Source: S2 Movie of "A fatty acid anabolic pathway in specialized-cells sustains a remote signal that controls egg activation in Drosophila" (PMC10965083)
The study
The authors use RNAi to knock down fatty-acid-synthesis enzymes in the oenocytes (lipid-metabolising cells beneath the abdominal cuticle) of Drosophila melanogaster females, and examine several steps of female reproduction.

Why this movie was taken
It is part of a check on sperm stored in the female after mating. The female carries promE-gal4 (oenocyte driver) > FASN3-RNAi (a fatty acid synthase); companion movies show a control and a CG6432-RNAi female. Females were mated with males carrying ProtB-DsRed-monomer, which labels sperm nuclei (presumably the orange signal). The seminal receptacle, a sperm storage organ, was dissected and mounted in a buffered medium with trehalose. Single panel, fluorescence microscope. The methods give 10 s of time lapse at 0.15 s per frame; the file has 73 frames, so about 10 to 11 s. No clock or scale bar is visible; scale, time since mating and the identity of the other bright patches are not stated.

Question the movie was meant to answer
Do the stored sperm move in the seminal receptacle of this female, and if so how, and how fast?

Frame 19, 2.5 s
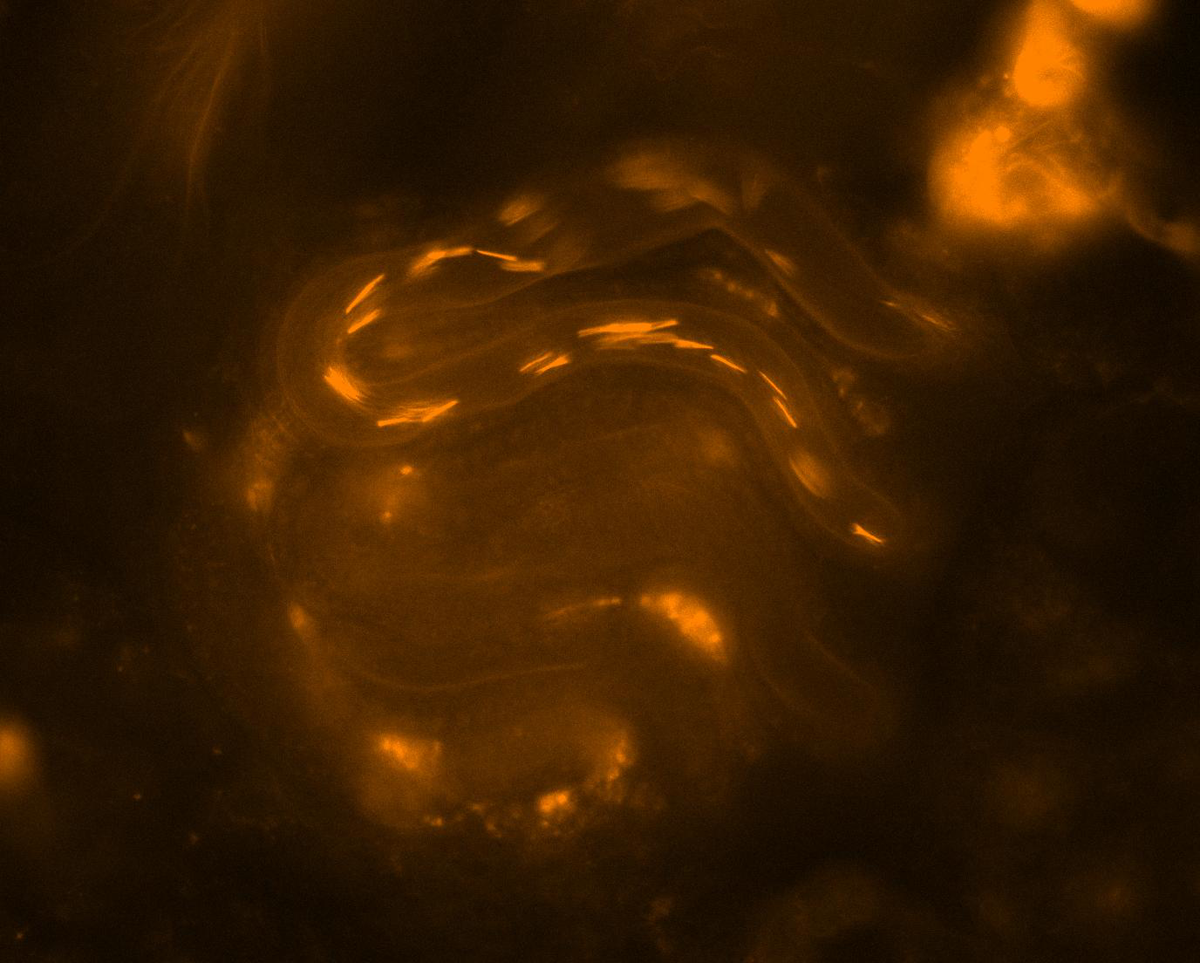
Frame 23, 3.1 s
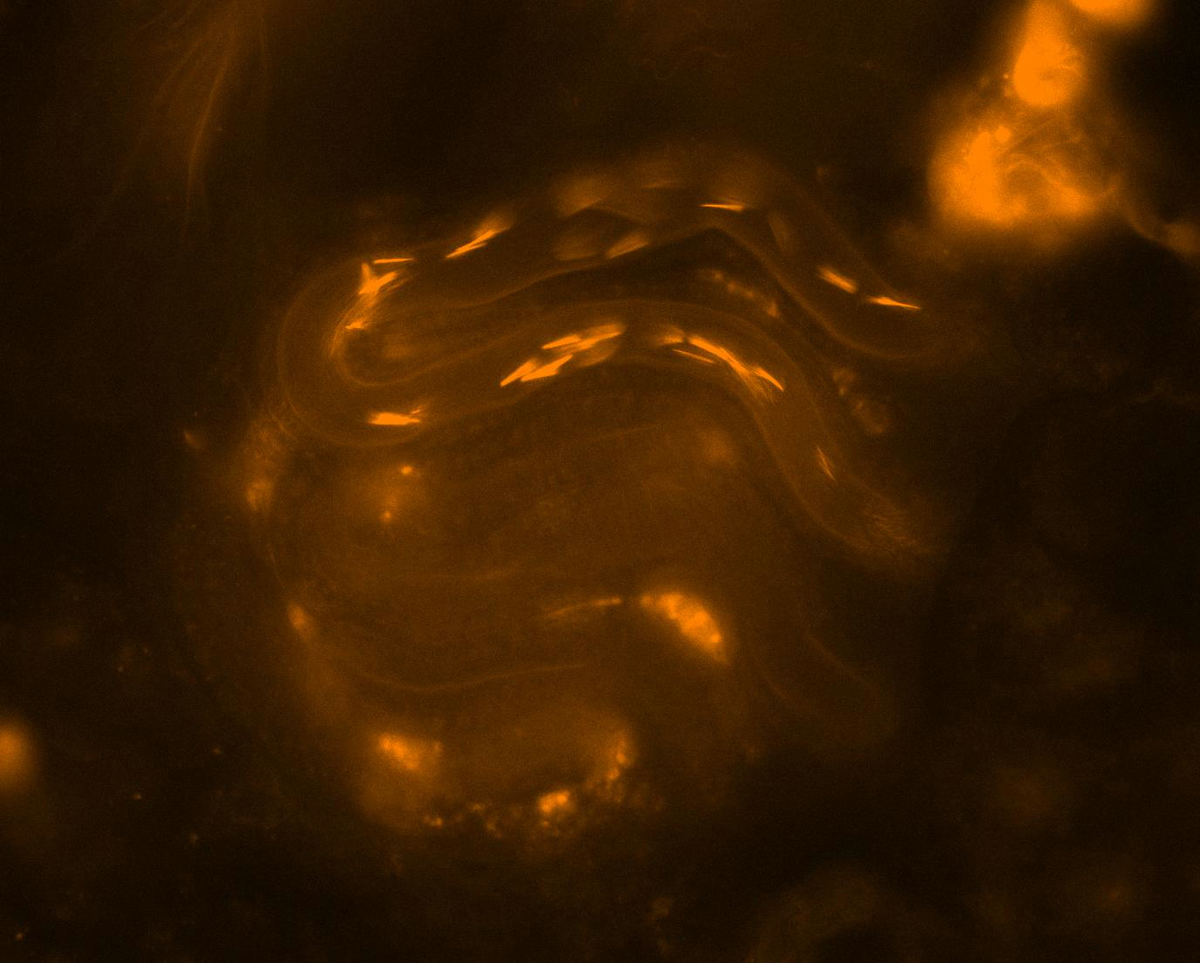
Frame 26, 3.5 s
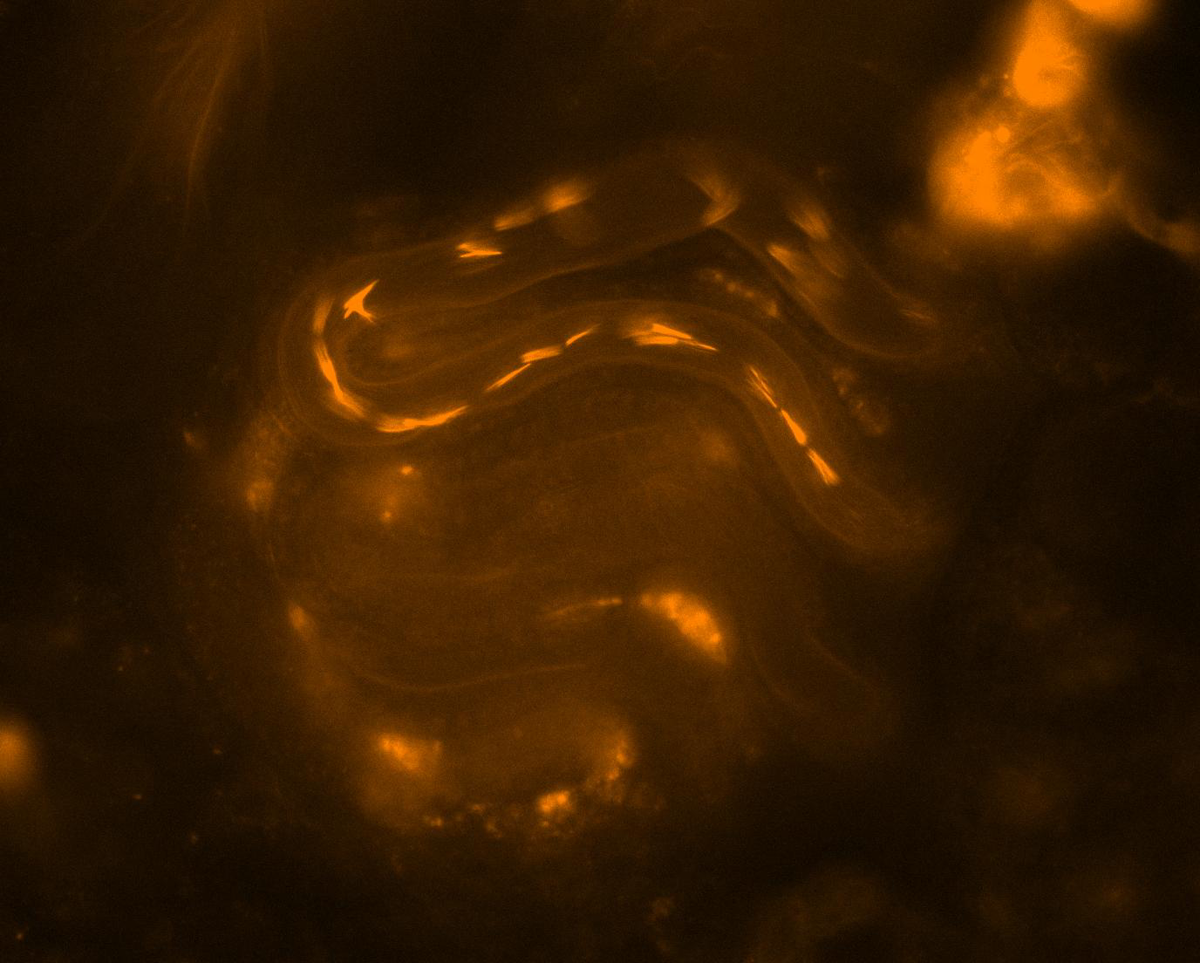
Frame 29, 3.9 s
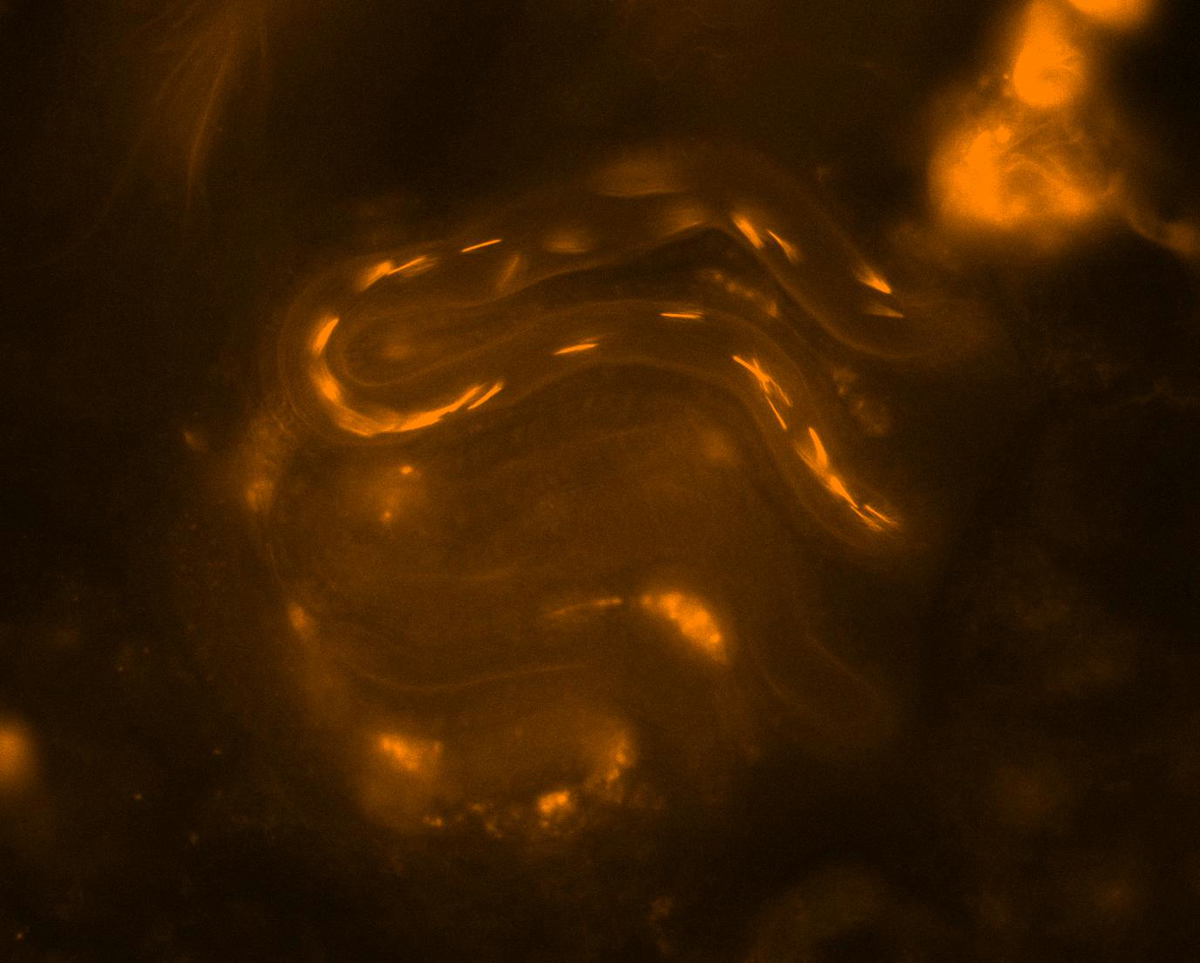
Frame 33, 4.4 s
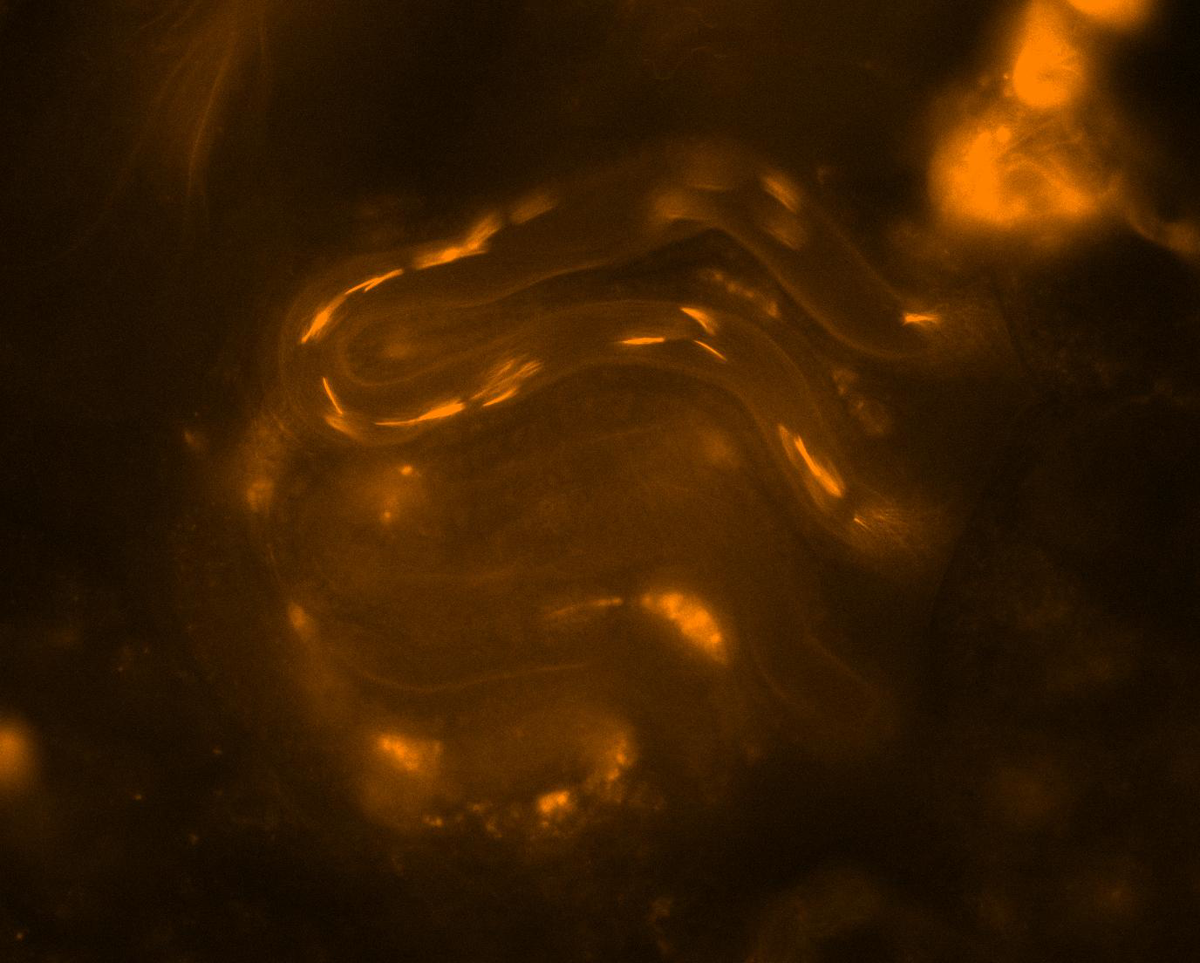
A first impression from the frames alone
Stored sperm reverse their net direction segment by segment: they diverge from the hairpin, converge on it, then run back through it. Frames: heads stream from upper to lower limb until about 2.2 s. The upper limb then withdraws while the lower limb still runs forward, so the hairpin drains both ways (about 2.5-5 s). The lower limb next turns back (about 5-6.5 s), opposing heads meet at the apex (about 7.2 s), and the whole hairpin then runs in reverse (7.6-10 s). The wall stays still throughout. Inference: bulk flow in a still-walled tube cannot diverge from one bend, so direction is set locally by the flagella. It then seems to spread between neighbours over seconds, as in a confined active fluid or through coupled tails. The background does not predict a store whose net transport flips within 10 s.

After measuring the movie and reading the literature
Stored fly sperm run two-way traffic
Sperm stored in a female fly's narrow storage tube swim both ways past each other at once, so the apparent reversal of the whole stream is a shifting balance between two opposing streams; whether neighbouring sperm coordinate their turns remains untested.

What could not be tested comes first: tails are invisible, no reversal front was followed, and coupling between sperm was not measured. Claims are limited to three females, one per movie.

After mating, a female fly keeps sperm in the seminal receptacle, a blind tube about as long as one sperm. Here only heads glow. The first reader saw the stream diverge from a hairpin, converge on it and run back, and inferred local reversals spreading between neighbours.

I straightened the tube and plotted heads against position and time. The tissue does not move. The net balance does change: the apex empties to about a third and refills, the far lower limb fills and empties, and mean velocity changes sign in both limbs. So the reader saw something real.

But whole streams do not reverse. In this movie 24 pairs of heads moving in opposite directions pass each other, against 0-3 when frames are shuffled; the control has 25 (1-7) and the CG6432 knockdown 26 (0-3). Both directions occupy 51 of 85 windows here. The final full reversal holds only in the lower limb; the upper limb is nearly balanced, 36 steps to 43. This also supports the reader's point that a common bulk flow is not responsible.

Must sperm coordinate to give the pattern? Not strongly. With two to seven head equivalents per segment, simulated independent sperm with assumed turning rates give similar swings, and show both a divergence and a convergence in about a third of runs. In this movie neighbours agree no more than shuffled tracks.

Several results go the other way. Neighbour agreement exceeds shuffle at 60-240 px in the other two movies. Windows with mixed directions are fewer than shuffle in all three: 51 v 58, 36 v 45, 61 v 71 (p 0.067, 0.012, 0.037). Cohorts travel together, and about three heads lie across the tube together at frame 60. The claimed direction map beats shuffle, though circularly, and the neighbour test would miss weak coordination. Weak alignment is therefore likely enough to keep open, but sperm that started together would show it without any coupling.

All three females show the two-way traffic, so it does not require the FASN3 knockdown.

The source paper uses these movies only for scalar speed. The nearest paper I opened tracked heads in the receptacle and found tail-first swimming; counts of opposing passings are what is left as new. I found no printed description of them in the passages I read, but the 2010 competitive-fertilisation paper was not available to me. The finding is a modest description of motile stored sperm.

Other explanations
1. Weak local coordination: cohorts share direction and turn loosely together over the two-way traffic. For: checks (other two movies; mixed windows), a check. Against: no significant neighbour agreement in this movie. Sperm that entered together and simply persist would look the same, so alignment is not proof of coupling. About 0.3.
2. Strong segment-wise reversal with a front spreading between neighbours (the first reader's full reading). Against: large opposing minority at most stages, passing pairs throughout, and no front was seen. A travelling front was not formally tested. About 0.05.
3. Pressure-driven or muscle-driven bulk flow moving all segments. Against: no drift and oppositely moving heads pass in one stretch. This leg of the first reader's argument is supported. About 0.02.
4. Mismatched heads at this frame interval, focus change or bleaching as the main cause. Against: passing pairs 24 against 0-3 in shuffled frames, long straight kymograph lines. They do affect dense or blurred stretches. About 0.03.

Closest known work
Nearest: PMC3098850 (Koettgen 2011, opened at passages). Same: live tracking of ProtB-DsRed heads in the seminal receptacle. Differs: it reports which end leads (220 of 222 sperm tail first) and speed. Left as new: a count of opposing passings and of local net-direction changes along the tube.
PMC3210755 (opened at passages): receptacle sperm spread along the tube in controls, clumped and immotile in gland-ablated females; no direction data in those passages.
PMC5765343 (opened at passages): sperm motion from dissected males and soon after transfer; receptacle passages concern counts.
PMC10847118 (opened at passages): receptacle structure; heads and tails in still images.
PMC5908526 (abstract only): simulated sperm suspensions with grouping and turbulence-like motion.
Manier et al. 2010 (Science) seen only as a citation, not read; it is a likely place for earlier movies.

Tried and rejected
Drift, repeated frames, jumps: none. U-turn counting along tracks found one and three abrupt reversals, because linking breaks at bent heads; not used as evidence that turns are rare. Transverse-blob detection missed the group turning at frame 60. The slant-stack table peaks at the slow cut-off in many cells and was used only to show both directions. My earlier wording that sperm turn one by one is withdrawn: a check shows about three heads across the tube together. No scale is given, so speeds stay in pixels.

